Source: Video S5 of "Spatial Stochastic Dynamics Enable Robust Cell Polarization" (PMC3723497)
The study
The authors combine live imaging of budding yeast (Saccharomyces cerevisiae) with deterministic and stochastic computer models of the polarisome, a protein complex at the tip of the mating projection that cells make in response to mating pheromone.

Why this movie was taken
It is the in vivo recording of the mutant lacking Spa2, a polarisome scaffold protein, for comparison with wild-type cells and simulations. The cells carry Sec3-GFP, a polarisome marker that is more abundant, and so easier to see, than the polarisome protein Bni1. It is shown here in red on black although the tag is GFP. Single panel, confocal microscopy. Cells had 2 h in alpha-factor (20 nM in the caption; the main text says 100 nM for the mutant comparison), then were imaged under isotropic conditions. The caption gives a frame every 10 s and 1 s of video as 30 s of real time. No clock or scale bar is visible; many file frames are repeats.

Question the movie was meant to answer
Without Spa2, how is the polarisome marker distributed in the pheromone-treated cell, and does this change over time?

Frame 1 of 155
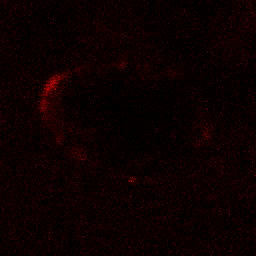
Two hours in alpha-factor have left this yeast cell polarized but poorly focused: Sec3-GFP lines one rounded end as a broad cortical crescent, strongest along one shoulder and fading along the other, rather than capping a narrow tip. Fainter patches dot the flanks and the opposite end. The strongest of them carry about a third of the crescent's peak signal and stand well clear of the noise, so some Sec3 does sit outside the main front. The cell interior is dark, so most detectable Sec3 is at the cortex.

From other work, pheromone binds the receptor Ste2 and freed Gβγ recruits the activators of Cdc42. Active Cdc42 engages the formin Bni1, which nucleates actin cables; myosin carries secretory vesicles along them, and the exocyst, including Sec3, tethers the vesicles where the projection grows. Vesicles also bring in polarity proteins, so the front can reinforce itself. Spa2 scaffolds Bni1 and its partners, and probably helps hold them in one compact cluster: without it, the Sec3-GFP domain is on average almost twice as wide (PMC8824340).

This cell lacks Spa2 and has no pheromone gradient to point the way, so its own feedback must maintain the front. The movie tests whether the marker stays spread, tightens or wanders. One frame cannot separate a stably broad domain from a smaller one caught while moving or splitting.

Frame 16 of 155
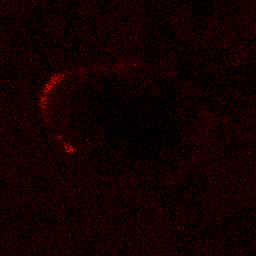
Without Spa2, the cell keeps its front at the same end but does not pull it into one cap. Sec3-GFP still lines the original shoulder, breaking into clumps and then rejoining, while at the other shoulder its diffuse patches give way to a compact spot that now rivals the main arc, with a dimmer stretch of cortex between them. The spot brightens step by step while the main arc barely changes, so a general rise in brightness does not explain it. The isolated spot on the far flank has faded, and the patch at the back is weaker, though both are near the noise.

Probably Cdc42 and actin-cable feedback still concentrates vesicle delivery locally, but without Spa2's cross-linking, neighbouring clusters can strengthen separately instead of merging into one. Sec3 could have gathered from the nearby patches or arrived fresh from the cytoplasm; a cluster drifting into the confocal slice could look similar. The spot's persistence will be telling.

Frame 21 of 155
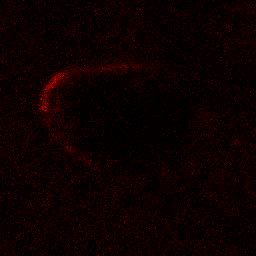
Without Spa2, the cell could not keep its second Sec3 cluster. The compact spot at the far shoulder has collapsed into dim, scattered patches that trail back along that flank, while the main arc has held its place and brightness, so bleaching or a general dimming cannot explain the loss. On the opposite flank, behind the main arc, Sec3-GFP has strengthened from faint patches into a nearly continuous band. The front therefore covers at least as much cortex as before, but its weight has shifted back toward the original shoulder.

This weakens the earlier idea of an established rival cluster. Probably chance vesicle delivery built the spot, and without Spa2 to hold Bni1 and its partners together, its components dispersed or returned to the cytoplasm before feedback could stabilise them. The larger arc may also have outcompeted it for shared polarity proteins. Sec3 need not have travelled from spot to flank, and a cluster slipping out of the confocal slice remains possible.

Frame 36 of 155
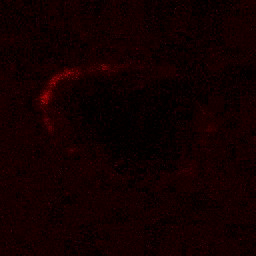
The cell without Spa2 is now holding one broad, lopsided front whose edges keep changing. The main Sec3-GFP arc stays on the original shoulder and lengthens in both directions, toward the flank behind it and across the tip, where a small clump appears just beyond its edge and becomes a dimmer tail. On the far shoulder, the scattered patches persist briefly and then fade to one faint spot, so no rival has re-formed there. The flank band noted last time loses its rear part and leaves a clump nearer the arc.

Sec3 is therefore being redistributed within the front, without yet narrowing into a cap. Probably the large arc keeps capturing actin cables and vesicles, so it and nearby clusters are replenished while remote patches lose material. Without Spa2's cross-linking, neighbouring clusters may join the arc without being compacted. Sec3 could also exchange with the cytoplasm instead of sliding along the membrane; these frames cannot distinguish the two.

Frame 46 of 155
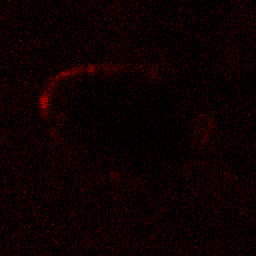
The cell without Spa2 bridges the gap between its main front and the neighbouring flank, making one longer, uneven domain. The flank clump first brightens while the cortex between it and the arc fills with Sec3-GFP. It then dims as the strongest flank signal lies closer to the arc, leaving a weak tail toward the back. The other edge retreats: the tail across the tip thins to a faint patch and the far-shoulder spot is lost, while Sec3 at the tip-side end of the arc spreads briefly and then regathers into a compact clump.

This supports the idea that nearby clusters join the front without being compacted. Vesicle delivery probably shifts among sites along the arc, so local peaks rise and fall while the domain persists. The flank peak could have moved inward, or one site could have lost Sec3 as another gained it. The faint patch at the back persists, so weak Sec3 accumulation there looks more credible than noise alone, though it has not grown into a second front.

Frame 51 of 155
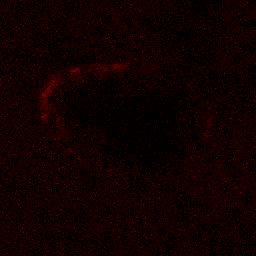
The cell without Spa2 has lost its strongest Sec3 focus and now spreads its front over several weaker ones. The compact clump at the tip-side end of the arc drops to about half and disperses into a dimmer band along the tip. The once continuous shoulder thins and breaks, leaving a small clump beyond a dim gap. On the flank, Sec3-GFP fades next to the arc but strengthens farther back, where a new peak forms. The shift inward noted earlier was therefore not lasting compaction. The cortex around the front loses about a quarter of its signal overall, so defocus may add to the dimming, but it cannot explain the gain on the rear flank.

Probably no site holds enough Bni1 for long without Spa2, so cables and vesicle delivery shift between sites before one can dominate. Sec3 lost from the tip may return to the cytoplasm and supply the rear flank, but these frames cannot trace that exchange. The back patch is weaker and the far shoulder has only faint patches, so the same broad region still holds the front.

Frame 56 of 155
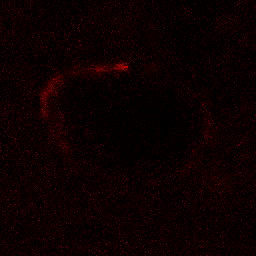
The cell without Spa2 is now building its strongest Sec3 focus on the flank, well away from the tip. The peak that appeared there has stayed in place and brightened, and a second, weaker clump has sharpened beside it toward the shoulder. Meanwhile the small shoulder clump has dissolved into a dim strip, and the band along the tip has kept its extent but not strengthened, so a general brightness change cannot explain the shift.

Probably the flank site has gained enough Cdc42 and Bni1 for cable-guided vesicle delivery to reinforce it. Local feedback therefore still seems to work without Spa2, while confinement to a single central site does not. A cluster moving into the confocal slice could also contribute.

Weak Sec3-GFP now follows the far shoulder more continuously, and the back patch has returned as a faint, longer streak. Both are close to noise, but they fit a marker that remains loosely confined rather than a second front.

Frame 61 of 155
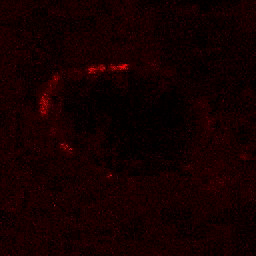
Without Spa2, the cell is now running several separate Sec3 foci at once instead of letting the flank site win. The leading flank focus brightens further, but its neighbour toward the shoulder has grown into a clump that nearly matches it. The band along the tip has gathered into a compact patch almost as bright, with a smaller clump at the shoulder. On the far shoulder, weak, diffuse Sec3-GFP has condensed into a spot almost exactly where the earlier one collapsed. A small point also appears farther back on that flank, well above the noise.

Local feedback therefore probably concentrates vesicle delivery at many sites, but without Spa2 to hold Bni1 and its partners together, no site captures enough shared material to silence the others. The return to the same place on the far shoulder suggests that the cortex there is predisposed to gather Sec3. The dim gaps suggest that Sec3 gathers locally, though fresh recruitment from the cytoplasm would look similar. A sharper, slightly brighter image could exaggerate the clumping, but the cortex between flank and shoulder does not gain while these foci strengthen, so brightness alone does not explain the pattern.

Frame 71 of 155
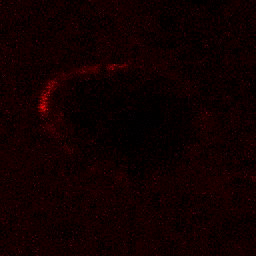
The cell without Spa2 is smoothing its separate Sec3 foci back into one long front, with the greatest weight returning to the tip. The tip patch first lengthens toward the shoulder, taking in the small clump's region, then becomes the brightest site. The leading flank focus weakens and breaks up early; its neighbour holds its signal longer, then spreads into a dim band that fills the shoulder gap. Only a narrow break remains between the two flank segments. The far-shoulder spot persists at first, then fades to a trace, the second compact spot lost there. The point farther back on the far flank recurs in the next image and then fades too.

The multi-focus state was therefore brief, and the flank site's lead did not last. Probably vesicle delivery and recycling keep shifting material within a permissive Cdc42 zone, and without Spa2 no focus holds its Bni1 long enough to become permanent. Slight defocus could blur the flank, but the tip stays bright.

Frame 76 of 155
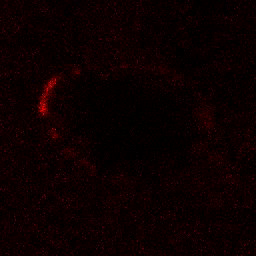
The cell without Spa2 has abruptly dropped the flank part of its front, leaving most of its Sec3 in a single arc at the tip. The tip arc keeps its place and peak brightness while its shoulder end brightens by about half, so Sec3-GFP is now more even along it; the long shoulder-to-flank band is gone except for one small clump and faint traces. The smooth, continuous front noted last time was therefore only a passing state.

Sec3 has meanwhile gathered as a weak spot on the far shoulder, closer to the tip than the earlier spots there, with fainter patches trailing along that flank, and the back patch is broader and stronger. The summed signal along the front cortex barely changes, so this looks like redistribution more than bleaching or a general loss of focus, although a tilt in the focal plane could contribute.

Probably the tip has kept enough Bni1 and cables to retain vesicle delivery, while flank sites, poorly anchored without Spa2, released theirs. Some freed Sec3 may have re-bound elsewhere through the cytoplasm. This is the narrowest continuous stretch of front for some time, but the scattered patches show that confinement is still incomplete.

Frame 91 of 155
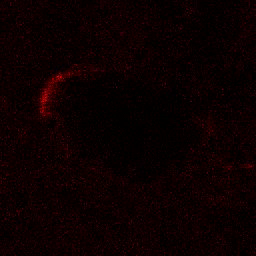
The cell without Spa2 is spreading its front back over the shoulder, so the narrow tip arc was another passing state. The arc first lengthens both ways: Sec3-GFP fills the gap to the small shoulder clump, while a thin tail replaces the far-shoulder spot. That tail is soon lost, leaving a fairly sharp edge, whereas the shoulder extension persists and tapers onto the near flank. Patches along the far flank outlast the tail, then fade to traces, and the back patch weakens.

The front is thus broader but more continuous, with fewer outliers. Probably the permissive Cdc42 zone still covers the shoulder, allowing vesicle delivery to repopulate it, while remote sites lose material to recycling or competition with the arc. Regrowth only on the original side hints at a lasting bias there, perhaps in Cdc42 or its regulators. Sec3 could spread from the arc or arrive from the cytoplasm. Slight dimming or defocus may hide weak patches. Spots beyond the cell's back probably belong to a neighbour.

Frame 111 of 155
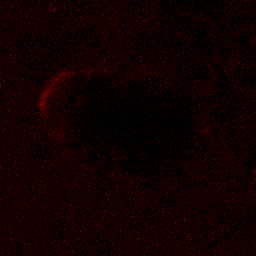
The cell without Spa2 has again seeded Sec3 clusters on the far shoulder and again failed to keep them, while the main arc holds the tip and original shoulder. Three separate Sec3-GFP spots appear along the far shoulder and flank as the arc stays bright; the front two give way to one short band, centred where earlier far-shoulder spots formed, which shrinks to a weak spot and then a diffuse trace. On the near side, the tapering extension breaks into a small clump and then returns to a dim tail.

This weakens my earlier suggestion that regrowth is biased to the original side: the far shoulder probably lies within the permissive Cdc42 zone too. New clusters there can probably start vesicle delivery, but without Spa2 they do not hold enough Bni1 to outlast competition from the arc. The two spots may have merged or been replaced from the cytoplasm.

Midway through, between two consecutive images, the tip, shoulder and far cluster each lose about a third of their Sec3-GFP signal. So uniform a step fits a change of focus or detection better than redistribution or gradual bleaching, and it is not clear evidence of Sec3 loss. The far cluster continues to fade after the step, when the arc hardly changes, so its loss is at least partly its own.

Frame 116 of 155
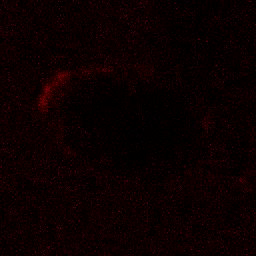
The cell without Spa2 keeps its main front in place while weak Sec3 at the margins is redistributed again. The arc still spans the tip and original shoulder, but its tail toward the far shoulder has drawn back, leaving a more abrupt edge. On the near side, the dim extension has firmed into a short, patchy band along the flank, almost continuous with the arc. The background is darker now, so a general brightening does not explain that gain.

On the far shoulder, the diffuse trace has faded, and a faint patch lies a little farther back, at the place where earlier clusters on that side formed. Sec3 could have shifted there or been newly recruited.

Probably the arc's cables and vesicles keep resupplying the adjoining flank, while detached far-side clusters lose material. Without Spa2, this maintains a front without compacting it. The arc persists at similar brightness, so the dimming noted last time was not the start of its collapse.

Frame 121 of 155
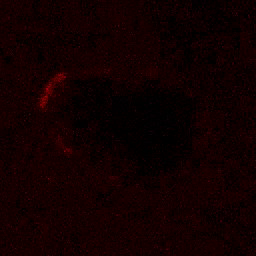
The cell without Spa2 has shifted its weak marginal Sec3 from one side of the front to the other. The near-flank band, which had just firmed beside the arc, fades to a trace. Meanwhile the faint far-shoulder patch strengthens into a short streak with a small spot at its rear end, at the place where earlier clusters on that side formed. Bare cortex still separates this streak from the main arc, which stays bright and looks thinner and slightly shorter. Opposite changes on the two sides argue against simple bleaching, though a small focus change could sharpen the arc and hide the near flank and the fading back patch.

The near-flank band was therefore not stably resupplied by the arc, as I suggested last time. Probably the far side remains permissive for Cdc42 activity, and Sec3 released elsewhere can re-bind there through the cytoplasm; fresh vesicle delivery would look the same. Clusters keep returning to one place there, which hints at a local landmark instead of chance alone. Without Spa2, earlier clusters there all dispersed, so the streak's persistence is again the test.

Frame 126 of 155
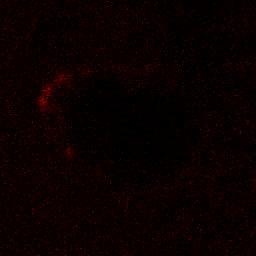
The cell without Spa2 is loosening its main front while one small Sec3 cluster on the far shoulder holds on. The arc keeps its span over the tip and original shoulder, but its Sec3-GFP becomes dimmer and broader and starts to separate into a stronger tip-side clump and a weaker shoulder clump. A small, faint patch returns on the near flank just behind the arc. On the far shoulder, the front of the streak fades, leaving the spot at its rear end in the same place and about as bright.

Because that spot holds while the arc weakens, bleaching alone is a poor explanation, although defocus could soften the arc and the darker background suggests some overall dimming. The streak may have condensed into the spot, or simply lost its front part. Probably the arc is retaining less Bni1, so vesicle delivery is again divided among local sites. The spot has partly passed the persistence test, but it has not grown into a rival front.

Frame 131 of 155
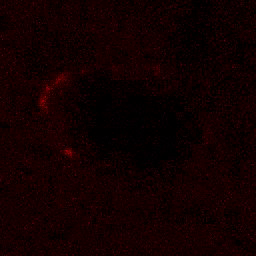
The cell without Spa2 is strengthening its detached Sec3 cluster on the far shoulder while the main front holds. That spot stays in place but nearly doubles in brightness and becomes slightly longer, matching the arc's peaks while covering far less cortex. The arc gains no signal, so a general brightness change does not explain the spot's growth, though a small focus shift could contribute. Bare cortex still separates the two, with no visible trail of Sec3 between them.

The cluster has therefore outlasted the streak it came from and is being added to, probably because enough Cdc42 and Bni1 have gathered there to draw in vesicles; recruitment of Sec3 from the cytoplasm would look the same. The arc remains one thin, uneven band instead of separating, so the loosening I described last time was slight or partly defocus. The patch just behind it on the near flank fades, while weak traces farther back and at the cell's rear are near noise.

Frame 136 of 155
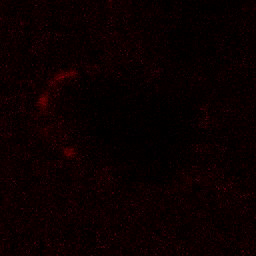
The cell without Spa2 is now splitting its main front, while the detached cluster on the far shoulder survives. The thin arc separates into a compact Sec3-GFP clump at the tip and a longer streak on the original shoulder, with much weaker signal between them. The streak also reaches a little farther toward the near flank. Overall dimming may exaggerate the gap, but it would not lengthen the streak. The separation suggested earlier, which I then played down, has therefore occurred after all.

The far-shoulder spot stays in place but becomes rounder and somewhat dimmer, so its strengthening has stopped without the collapse that ended earlier spots at this place. Three sites now share the marker. Probably each retains enough Cdc42 and Bni1 to receive some vesicles, but without Spa2's cross-linking none gathers the others in. Sec3 from the gap could have joined either piece or returned to the cytoplasm. The weak streak at the cell's back remains near noise.

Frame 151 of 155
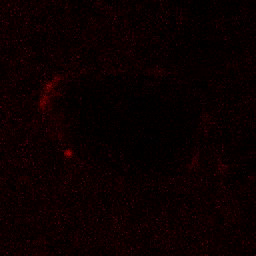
The cell without Spa2 has rejoined its split front and shortened it toward the tip, while the far-shoulder cluster survives a dip and tightens. Sec3-GFP first refills the gap between the tip clump and shoulder streak, so the split lasted only about one image interval; the arc then loses its end toward the near flank, and its weight shifts to the tip before evening out. The far-shoulder spot dims and stretches, then regathers at the same place into a compact point as bright as the arc, which is dimmer than it was early on. A weak trail along the far shoulder nearly links the two and then weakens.

The spot has now lasted about a minute, the longest of any cluster on that side, so detached sites do not always collapse, as the earlier losses suggested. It sits where the earlier far-shoulder clusters formed and is no brighter than the first of them, so what is new is its persistence. Probably it keeps enough Cdc42 and Bni1 to recapture vesicles, while without Spa2 neither site absorbs the other. Sec3 may pass between them along the cortex or through the cytoplasm. Sharper focus could exaggerate the spot's tightening, but not the arc's one-sided retreat. Faint patches at the back remain near noise.

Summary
Pheromone signalling activates Cdc42, which recruits the formin Bni1. Actin cables then bring in vesicles that the exocyst tethers, reinforcing the front; Spa2 normally helps hold this machinery together. The file holds 31 distinct images, five file frames each; at 10 s per image they cover about 5 min. The cell starts with Sec3-GFP in a broad crescent over the tip and one shoulder. A second cluster forms on the far shoulder by 30 s and is dispersing at 40 s. By 90 s the front extends along the near flank; at 110–120 s it breaks into several foci, including one at the same far-shoulder place, then rejoins by 140 s. At 150 s most of the flank signal disappears, leaving a tip arc that respreads over the shoulder by 180 s. A far-shoulder cluster returns at 190–210 s and fades; at 210 s the whole front dims by about a third and stays dim. From about 240 s a cluster persists at that far-shoulder place; the arc splits near 270 s and has rejoined by 280 s. Polarity is therefore kept, probably by Cdc42 and vesicle feedback, without lasting compaction.

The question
Without Spa2, the marker mostly occupies a broad, uneven cortical domain over the tip and shoulder, with detached patches beyond it, and this pattern changes within tens of seconds. The same end stays polarized, but the domain lengthens (frame 46), fragments (61), narrows to the tip (76), respreads (91), splits (136) and coexists with a separate spot (121–151). The movie answers clearly for the distribution in this cell and slice. Gradual bleaching explains little of it, because total signal along the front fluctuates without a steady fall over the first 200 s; the later step probably reflects focus or detection. It answers only partly whether Spa2 loss is responsible, with one mutant cell and no wild type. In the study's Spa2-GFP recording (Video S7), the marker stays in one compact cap that swings and stretches at the tip, but the marker differs. In other work, Sec3-GFP is wider without Spa2 (26.0° against 14.3° at half-maximum) and forms mini-clusters in mutants of this kind (PMC8824340), in line with this cell. Sec3 also reports Bni1 only indirectly.

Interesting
First, the main far-shoulder clusters (frames 6–16, 61–66, 101–106, 121–151) form at almost the same place, within a few hundredths of the cell's length. A fixed cortical landmark, local membrane shape or a starting second growth site could draw them there. I am fairly sure of the recurrence, but not of its cause; longer z-stacks with Cdc42-GTP, Bni1, septin and Sec4 markers would test it.

Second, the near-flank band vanishes within about one image interval (frames 71–76) while the arc's shoulder end brightens and total front signal hardly changes. Weakly anchored sites may release Sec3 that the arc recaptures. I am moderately sure, since focal tilt could contribute; fast z-stacks and photoconversion of the flank would help.

Third, the last far-shoulder cluster survives about a minute where its predecessors at that place dispersed, although it is no brighter than the first. It outlasts them after the front has dimmed, so weaker competition from the arc is one possibility, but the dimming may be only optical. I am fairly sure it persists but unsure why; following many cells for longer, with focus held fixed, would show whether such clusters become projections.

